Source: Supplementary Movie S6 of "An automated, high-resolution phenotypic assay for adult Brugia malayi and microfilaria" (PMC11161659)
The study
The authors wrote tracking software (BrugiaTracker) that measures movement and body shape of the parasitic filarial worm Brugia malayi in vitro, and used it on adult worms with and without anthelmintic drugs.

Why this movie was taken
It is the control example of adult tracking; companion movies show worms in albendazole or ivermectin. One adult male worm lies in 10 µL of medium in a circular indentation of a microplate lid, under a coverslip; the negative control was RPMI medium with 1% DMSO. Single grey-scale view through a stereo microscope, no fluorescence; the worm is the dark thread, and the area outside the well is black. Software overlays: the red ellipse is fitted to the worm body in each frame (for orientation and eccentricity); the blue line is the path of the body's centroid. Videos were recorded at 5 frames per second, but how the file's frames map to real time is not stated. No clock or scale bar.

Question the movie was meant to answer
How do the position and body shape of an adult worm without drug change over time, and can the software follow them?

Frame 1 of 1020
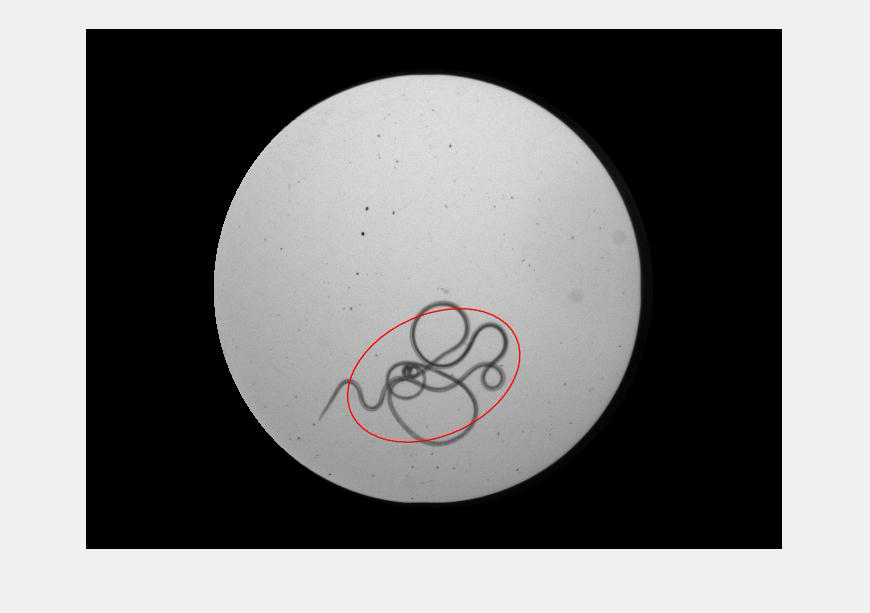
The system is one adult male *Brugia malayi*, a lymphatic parasite, whose posture reports how well its nerves and muscles work. As in other nematodes, its body wall has only longitudinal muscle, which pulls against a pressurised body cavity and an elastic cuticle. With no circular muscle, shortening one side bends the body, and the opposite side and internal pressure help restore it. From work in related nematodes, excitatory acetylcholine and inhibitory GABA from the nerve cords coordinate the two sides, so bends can travel along the body. In a lymphatic vessel the walls give such waves something to push against; a thin film of medium offers less purchase, so the worm may writhe more than it travels.

This worm, without drug, sets the baseline for anthelmintics that might weaken or paralyse it. The tracker will follow its centroid and the fitted ellipse.

The worm now holds many bends of differing curvature at once: broad loops, small tight coils and a wavy, tapered free end. The body crosses itself repeatedly, yet the slender end reaches out of the tangle. The tightest coil, within the tangle, may be the male's ventrally curled tail, making the free end probably the head. This posture fits active muscle, but one frame cannot show movement.

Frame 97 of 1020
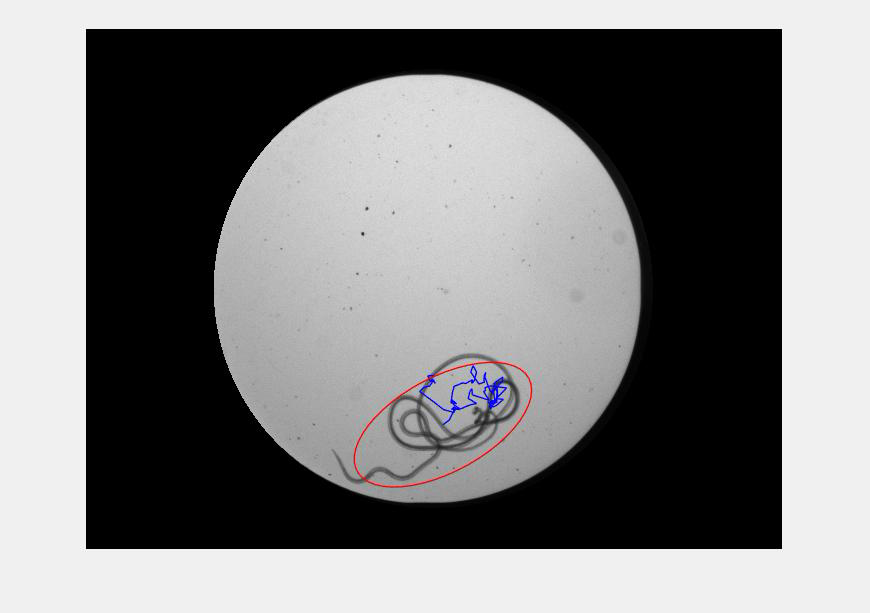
The worm is rebuilding its posture all along its body: broad loops open, tighten and change places, and the fitted ellipse swings between elongated and nearly round. Such varied bending needs muscle segments contracting and relaxing independently, so nerve cords and muscle are evidently working in this drug-free worm. Probably local excitation on one side is paired with inhibition on the other, as in related nematodes.

The slender end is the great explorer. It swings from one side of the tangle to the opposite side, is drawn in among the coils, then reaches out again in a wavy line near the well's edge. The small tight coil persists in most views while the loops around it reshape, which supports the male-tail reading and probably reflects sustained ventral curvature.

All this effort yields little travel. The centroid track doubles back and clusters, ending only slightly nearer the well's edge than it began, as expected if bends largely push against fluid or the worm's own coils.

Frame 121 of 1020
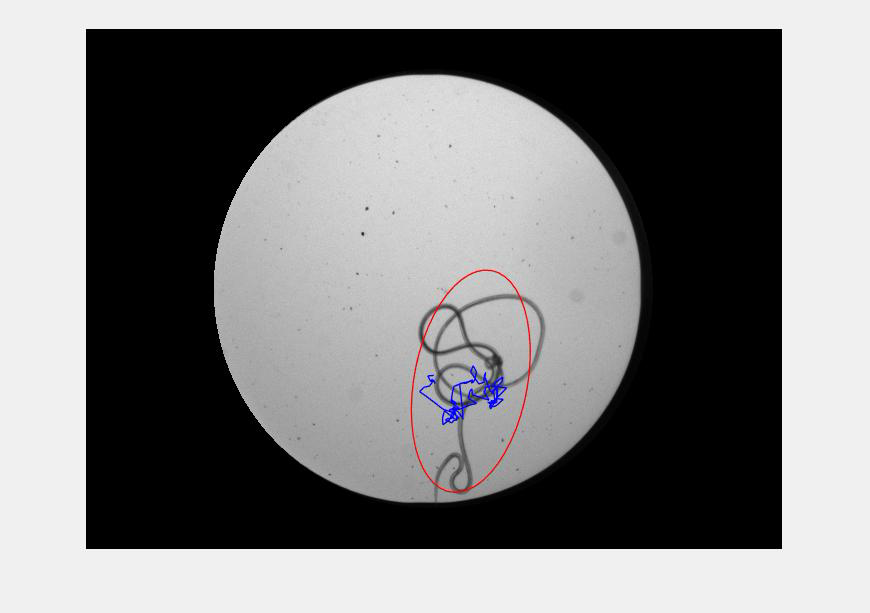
The worm alternates between gathering its slender end in and thrusting it out, while the rest of its body re-forms its loops. The wavy free end first folds into a hairpin, then closes into a small loop beside the coils. Its tip re-emerges, and by the last frame this end runs to the well's edge with a tight bend just behind the tip. Such quick, sharp reversals suggest fine local control of muscle on opposing sides, and fit a searching head, though that identity remains inferred.

The largest change comes last: the broad loops open toward the well's centre as the slender end reaches the rim, stretching the fitted ellipse and carrying the centroid back away from the edge. The rim may have given the worm purchase, but uncoiling alone could explain this shift.

One refinement: open rings come and go, so the compact dark knot that persists among the loops is the better candidate for the coiled male tail.

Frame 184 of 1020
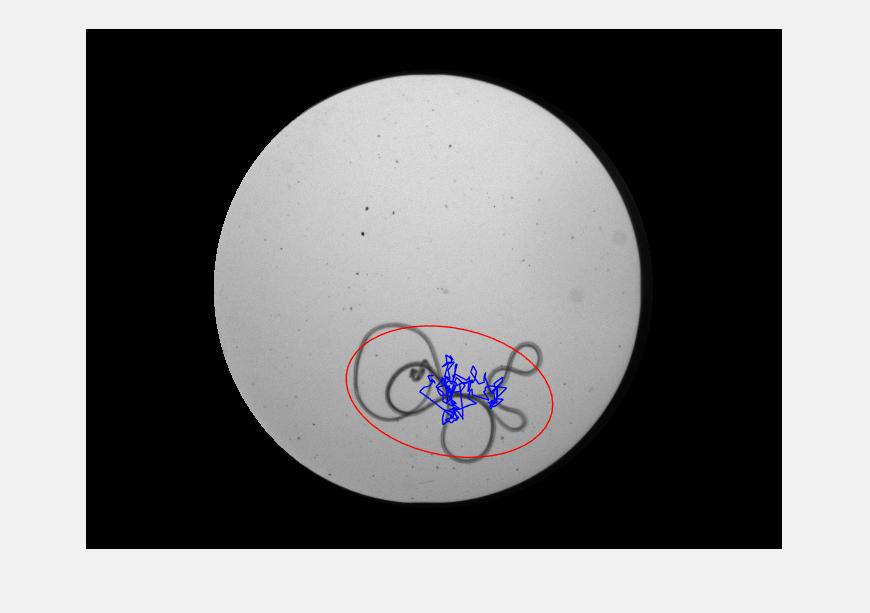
The worm withdraws from the rim and redirects its reach sideways, turning its whole posture without going anywhere. The slender end hooks back at the edge, curls into a spiral and is drawn in. The body then pushes out a long hairpin to one side, from which the slender end unfurls in a wavy line, its tip briefly reaching the rim again, before folding back among small loops. This sequence probably reflects bends passed along the body by neighbouring muscle segments, although passive dragging by active segments could contribute.

The compact knot now separates clearly from the loops, as a tight curl at the inner end of a spiral of body. It stays coiled while being carried across the tangle, which strengthens its reading as the male tail and the slender end's as the head.

The fitted ellipse swings from radial to roughly parallel to the nearby rim, yet the centroid stays on ground already covered. Rim contact therefore brought no lasting travel, and posture reports this worm's vigour better than displacement.

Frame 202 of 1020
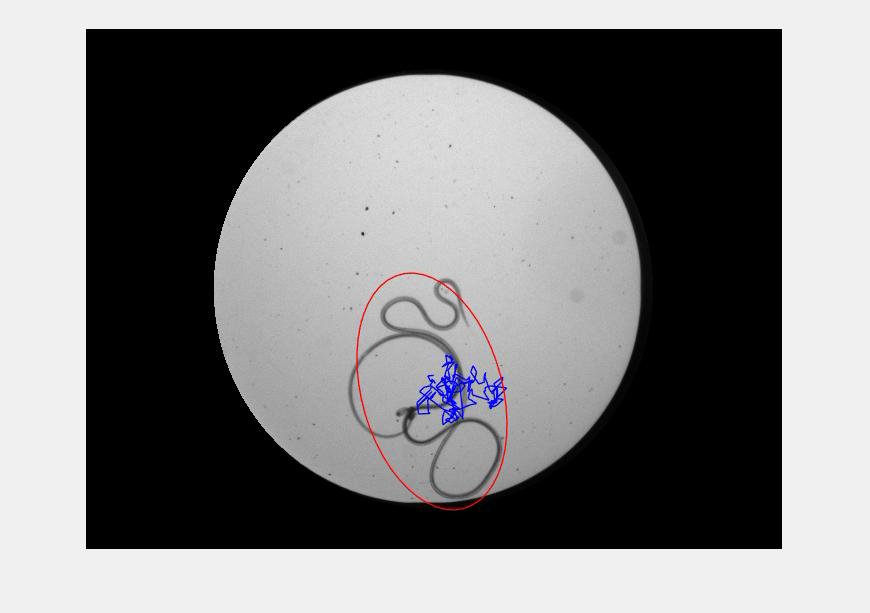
The worm now bends its two ends in different ways at once, which suggests that its nervous system controls body regions semi-independently. The slender end leaves its sideways reach and swings toward the well's centre, carrying alternating bends, which implies that opposite sides contract in neighbouring stretches. It nearly holds this S-shape while the rest of the body winds into a tight spiral of several turns around the knot. The spiral then opens into two broad loops, one against the rim. Winding requires a long stretch to bend the same way, probably through contraction along one side. That contraction is brief, because the tight spiral forms and is open again within about four frames. Unwinding probably combines relaxation there, contraction opposite and elastic recoil from the cuticle and internal pressure.

In *C. elegans*, motor neurons sense body bending and cross-inhibit the two sides (PMC5780044); similar local wiring could let distant regions differ here.

The knot stays curled through both winding and unwinding, so its curvature does not depend on the coils around it, as expected of a male tail. The centroid shifts only slightly beyond old ground.

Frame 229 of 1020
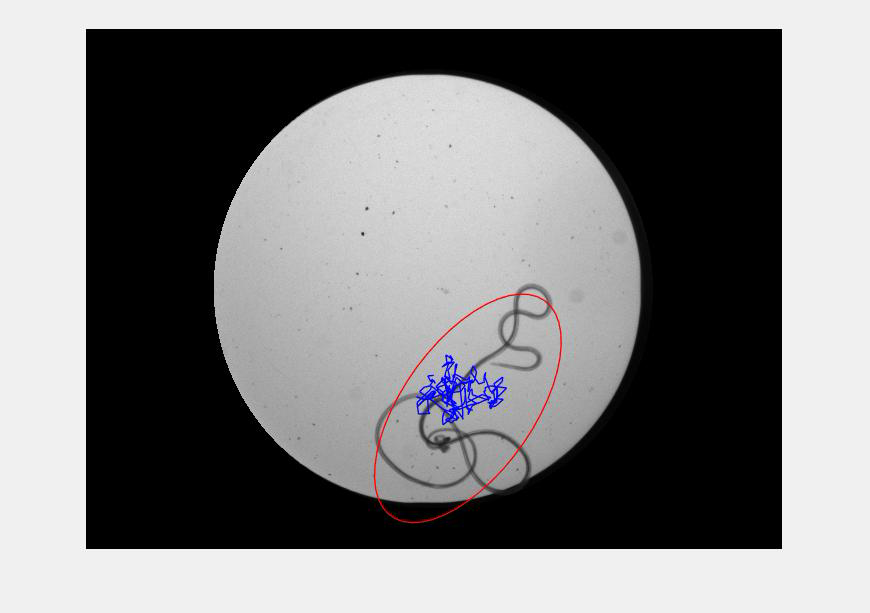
The worm gathers its body, then uses the coiled rear as a loose base while the slender front reaches out again. Early on, the broad loops close into overlapping coils. They soon reopen around the tail knot, and the front extends toward the well's centre on a fairly straight stretch with a hook at its end. It then folds sideways, its tip briefly pointing back, and re-extends in a zigzag.

Throughout, the front carries short, tight bends while the rear of the body forms broad loops, the front typically curving more than one and a half times as sharply. Body width does not explain this. The front tapers only near its tip, and its tightly bent stretch is at least as wide as the loops leading to the tail. Stronger or more finely divided muscle activity in the front is therefore more likely, though wall stiffness could also vary along the body. The views are too widely spaced to show which way bends travel.

The knot loosens slightly at times but never uncoils, suggesting adjustable muscle tone on top of a resting curl. The ellipse swings to the opposite tilt, yet the centroid stays on old ground. When a loop slips past the visible rim, the fit misses part of the body.

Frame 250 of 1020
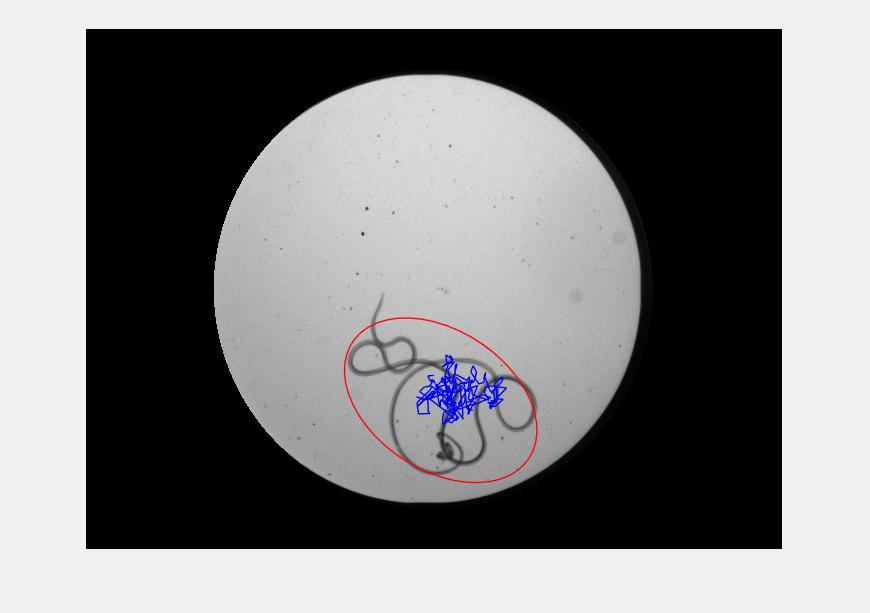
The worm now sweeps its slender front through a wide arc from one flank of the tangle to the other, while the tail knot stays almost in place like a loose pivot. The front carries two small loops as a figure-eight, with the free tip flicking to one side, to the other and back, and finally pointing toward the well's centre. Adjacent loops of opposite sense suggest that neighbouring stretches contract on opposite sides. The figure-eight persists through several views, opens to a single loop, then re-forms, so this is probably a repeated motor pattern with the tip steered separately.

The rest of the body gathers into overlapping coils, presses a broad loop against the rim, then draws inward. As the front reaches its new side, another loop bulges opposite. Such counter-movement, together with most body mass lying in the rear, probably explains why the fitted ellipse reverses its tilt yet the centroid stays on old ground.

The knot now looks jagged, perhaps because the tail coils out of plane like a corkscrew. Vigour shows no sign of waning.

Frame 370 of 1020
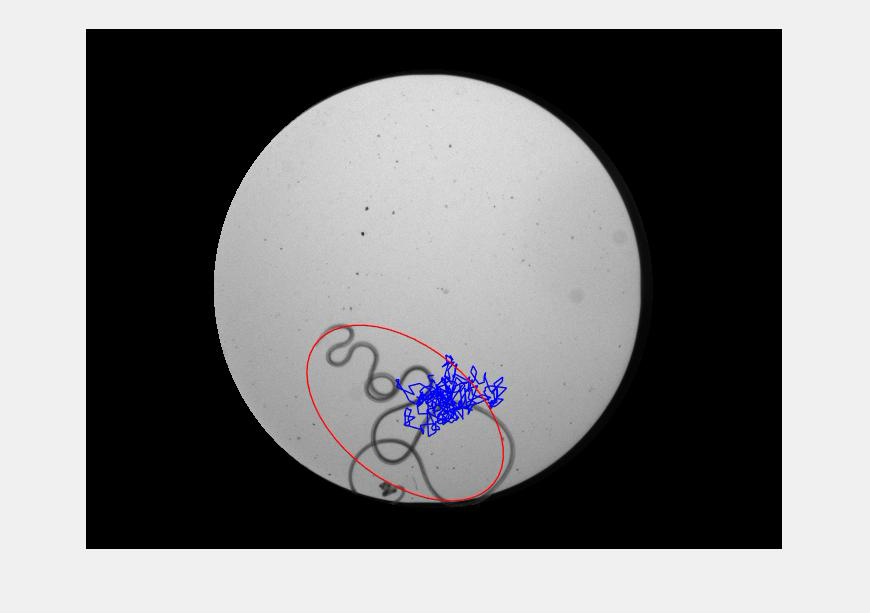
The worm now switches repeatedly between gathering into a compact tangle and thrusting its front back out to the same side. It reaches first as a long hairpin with its slender tip doubled back, then as small loops, and finally as a tight zigzag with one small ring. The ellipse therefore lengthens and shortens but keeps much the same tilt, unlike the earlier reversals. Gathering probably recruits one-sided contraction over long stretches, and reaching breaks this into shorter, alternating bends. The reaches follow no regular period, so this is switching between two states rather than a rhythm.

The rest of the body presses broad loops against the rim, which may brace the reach. The tail is not a lasting pivot, as I suggested earlier: it is carried inward, then out to the rim. Its knot appears as a small open ring before turning jagged again, which fits a corkscrew coil seen from different angles, though changing muscle tone is possible.

The centroid spreads modestly toward the front's side and the rim, so vigorous bending still yields little travel.

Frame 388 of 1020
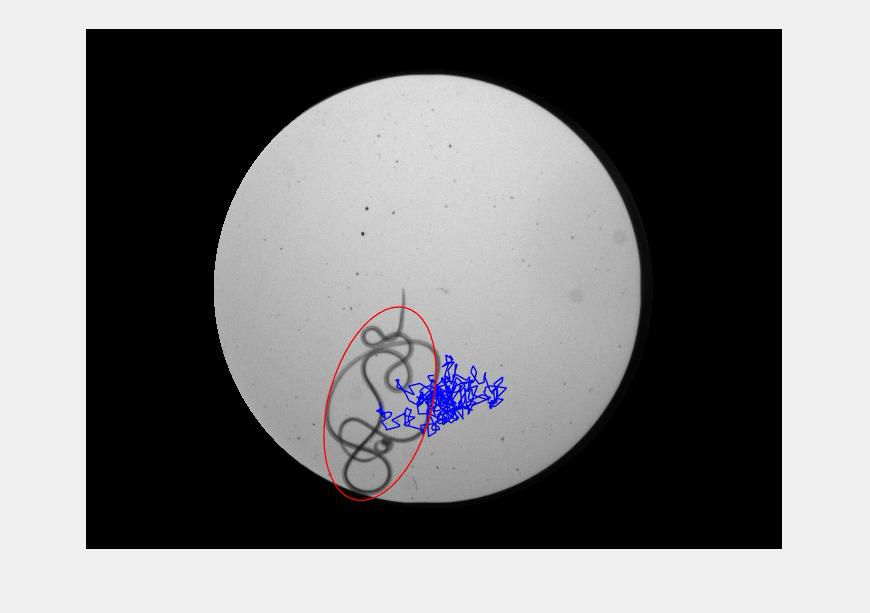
The worm moves its body mass toward the side its front has been exploring, mainly by pulling in the broad loop of body that bulged opposite. That loop folds in, swings out again, then is drawn in once more, while crossed coils gather against the rim on the front's side. The centroid edges just beyond its old ground. This is a small shift, probably made by pulling against fluid drag, with the rim perhaps adding purchase.

The front keeps forming one or two small rings just behind its tip, which supports a recurring motor pattern there. The tip itself repeatedly straightens beyond them, first sideways and finally toward the well's centre. A straight tip beside a tight ring suggests balanced muscle tone on its two sides, or relaxation with internal pressure and cuticle straightening it, while the stretch behind contracts one-sidedly.

The tail knot changes between jagged knot and small ring as its stalk swings in from the rim, yet never uncurls. Activity remains brisk.

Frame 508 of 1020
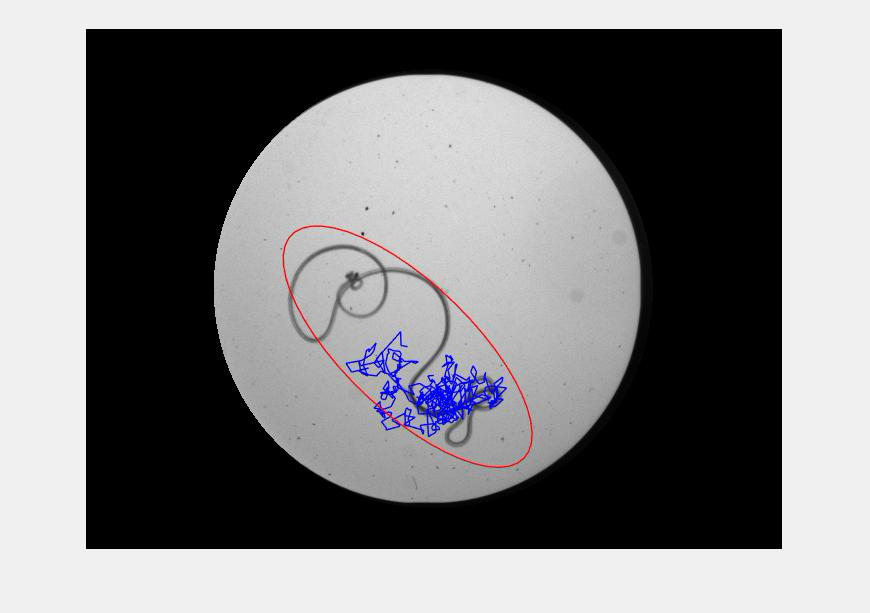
The worm now shifts its body inward, away from the rim, its clearest relocation so far, and turns itself end for end. It first swings its tail out toward the rim on a long arc, then pulls it in while the slender front reaches toward the well's centre with two tight bends and a straight tip. After gathering into a compact tangle, it opens widely: the tail knot now lies on the inner side among broad loops, while small loops of the forward body lie back over old ground and the slender tip reaches out there to the rim.

The centroid enters new territory. Loops press the rim early, but most of the inward shift follows after they have left it, before the tip makes its single late touch, which weakens my idea that travel depends on bracing there. A slender body slides lengthwise more easily than sideways through viscous fluid, so changing bends can probably yield net movement; friction with the chamber surfaces may help.

The knot stays curled through this large swing, so the tail is being carried by bending elsewhere. Such wide uncoiling argues against fatigue or paralysis.

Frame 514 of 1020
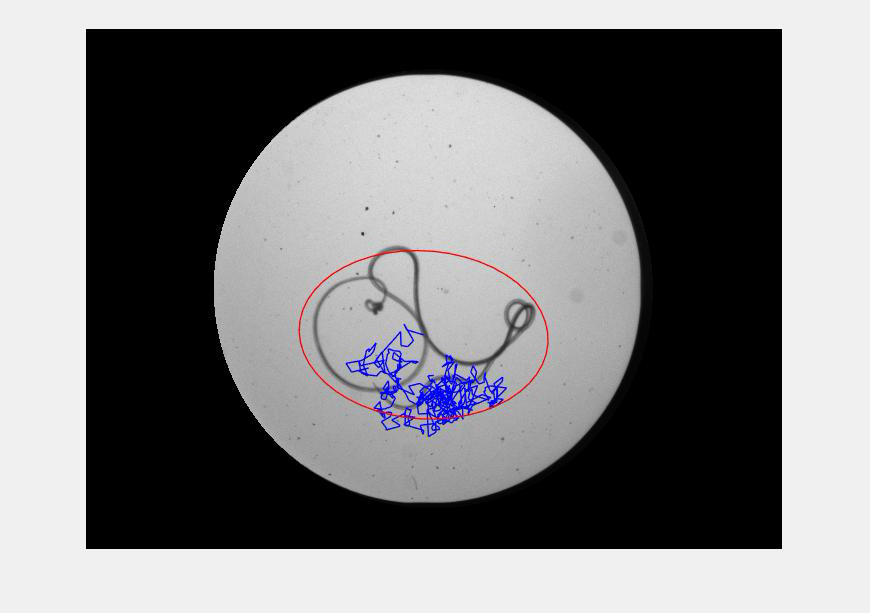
The worm swings its forward body inward from the rim, then reshapes its rear in a quick second step. The small loops, which lay over old ground, first rise toward the well's centre as a doubled strand capped by a tight double ring. The thicker-looking arc where body lies beside the tail then folds into a rounded hairpin, and the strand swings outward to the far flank. Winding a stretch into a double ring requires one-sided contraction along it; the smooth S beyond it suggests that the active side switches along the body.

Body runs both into and out of the ring, and the faint slender tip trails back below the large tail loop, so the ring lies well behind the head.

The tail knot stays curled while carried a short way. The centroid shifts slightly sideways on its new ground, so the relocation holds.

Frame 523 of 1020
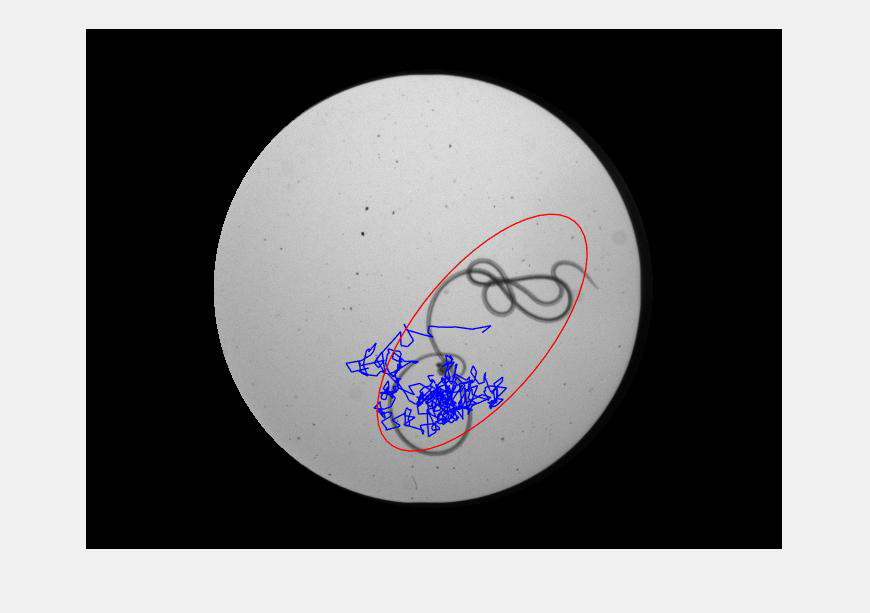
The worm reaches and then hauls in its rear, producing the fastest relocation so far. It first frees its slender front from beneath the tail loop, then sweeps it to the opposite flank and toward the rim, opening the middle of its body into a long S. The front ring then stays nearly in place while the S tightens and the tail loop swings toward it. The centroid makes its longest single step at that moment, before any clear rim contact; across the interval it moves about a sixth of the well's width. Drag on the extended, looped front probably resisted backsliding while alternating mid-body contractions shortened the span.

The double ring loosens to a single loop during the reach. The front later folds into several overlapping loops, so relaxation and one-sided contraction succeed each other quickly there. The slender tip emerges beyond these loops, confirming that they lie behind the head.

The tail knot stays curled throughout, as passive cargo. Once the front folds, the centroid barely moves, showing that vigorous bending need not produce travel.

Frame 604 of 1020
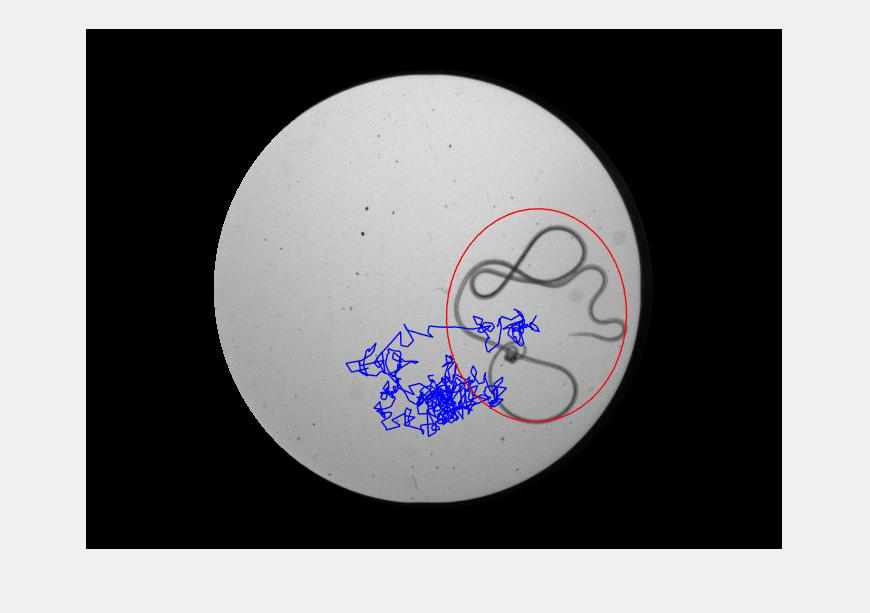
The worm completes its relocation by drawing its trailing rear off the old ground, then bends vigorously in place. Early in the interval a large rear loop still spreads over the old ground. It is then pulled in beside the coiled mid-body, and the centroid moves on by nearly a tenth of the well's width, again without rim contact. After that the centroid forms a fresh cluster nearer the rim, so the relocation was a brief episode between stationary bouts. With no drug added, such switching is part of the baseline.

Different stretches now change shape at different rates. A broad mid-body loop recurs in every later view, and the large loop ahead of the tail mostly persists, although it opens once. The slender front, by contrast, sweeps across the tangle, curls among small rings, then unfurls toward the rim as a wave with its tip turned back. The broad loops probably reflect lasting one-sided muscle tone, and the front's alternating bends a rapid exchange of active sides.

The tail loop drags the curled knot into the tangle, then pushes to the rim and retracts. The centroid hardly follows, so rim contact alone does not produce travel.

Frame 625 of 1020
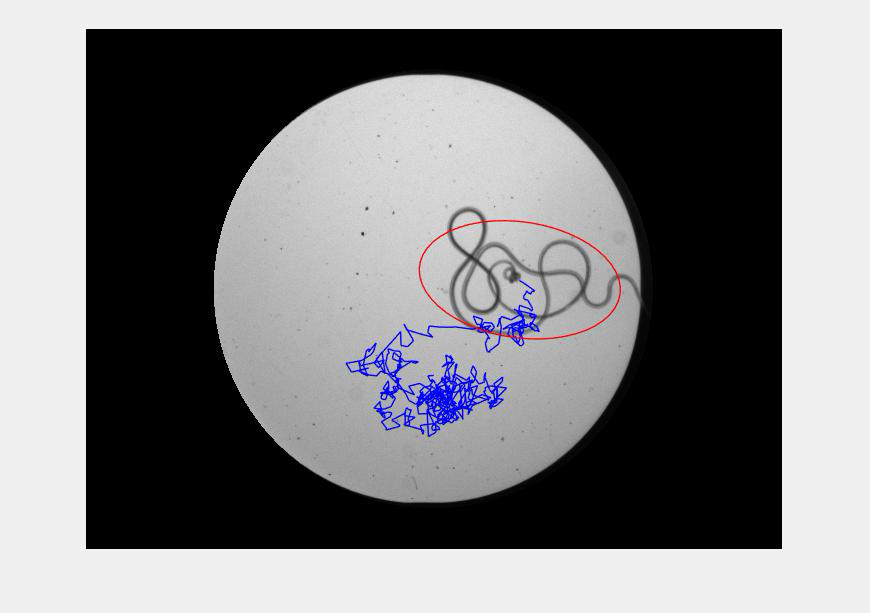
The worm hauls in its rear and starts a second relocation, this time roughly along the rim and farther from its original ground. The large tail loop stays open at first, then shrinks and folds into the mid-body coils, carrying the tail knot with it. Most of the centroid's shift comes during this late retraction. As in the earlier long step, pulling in the rear accompanies travel. Probably the looped mid-body and extended front resist sliding while the rear is drawn toward them, although part of the shift is simply redistributed body mass, and the fit misses the tip beyond the visible rim.

The slender front touches the rim, sweeps along it beside the tail loop, then swings back to the rim near where it began. Mid-body loops repeatedly form a figure-eight, so opposite-sided contractions in neighbouring stretches are not confined to the front.

The knot now shows a small ring beside a dense spot, supporting a corkscrew of more than one turn that stays curled while carried.

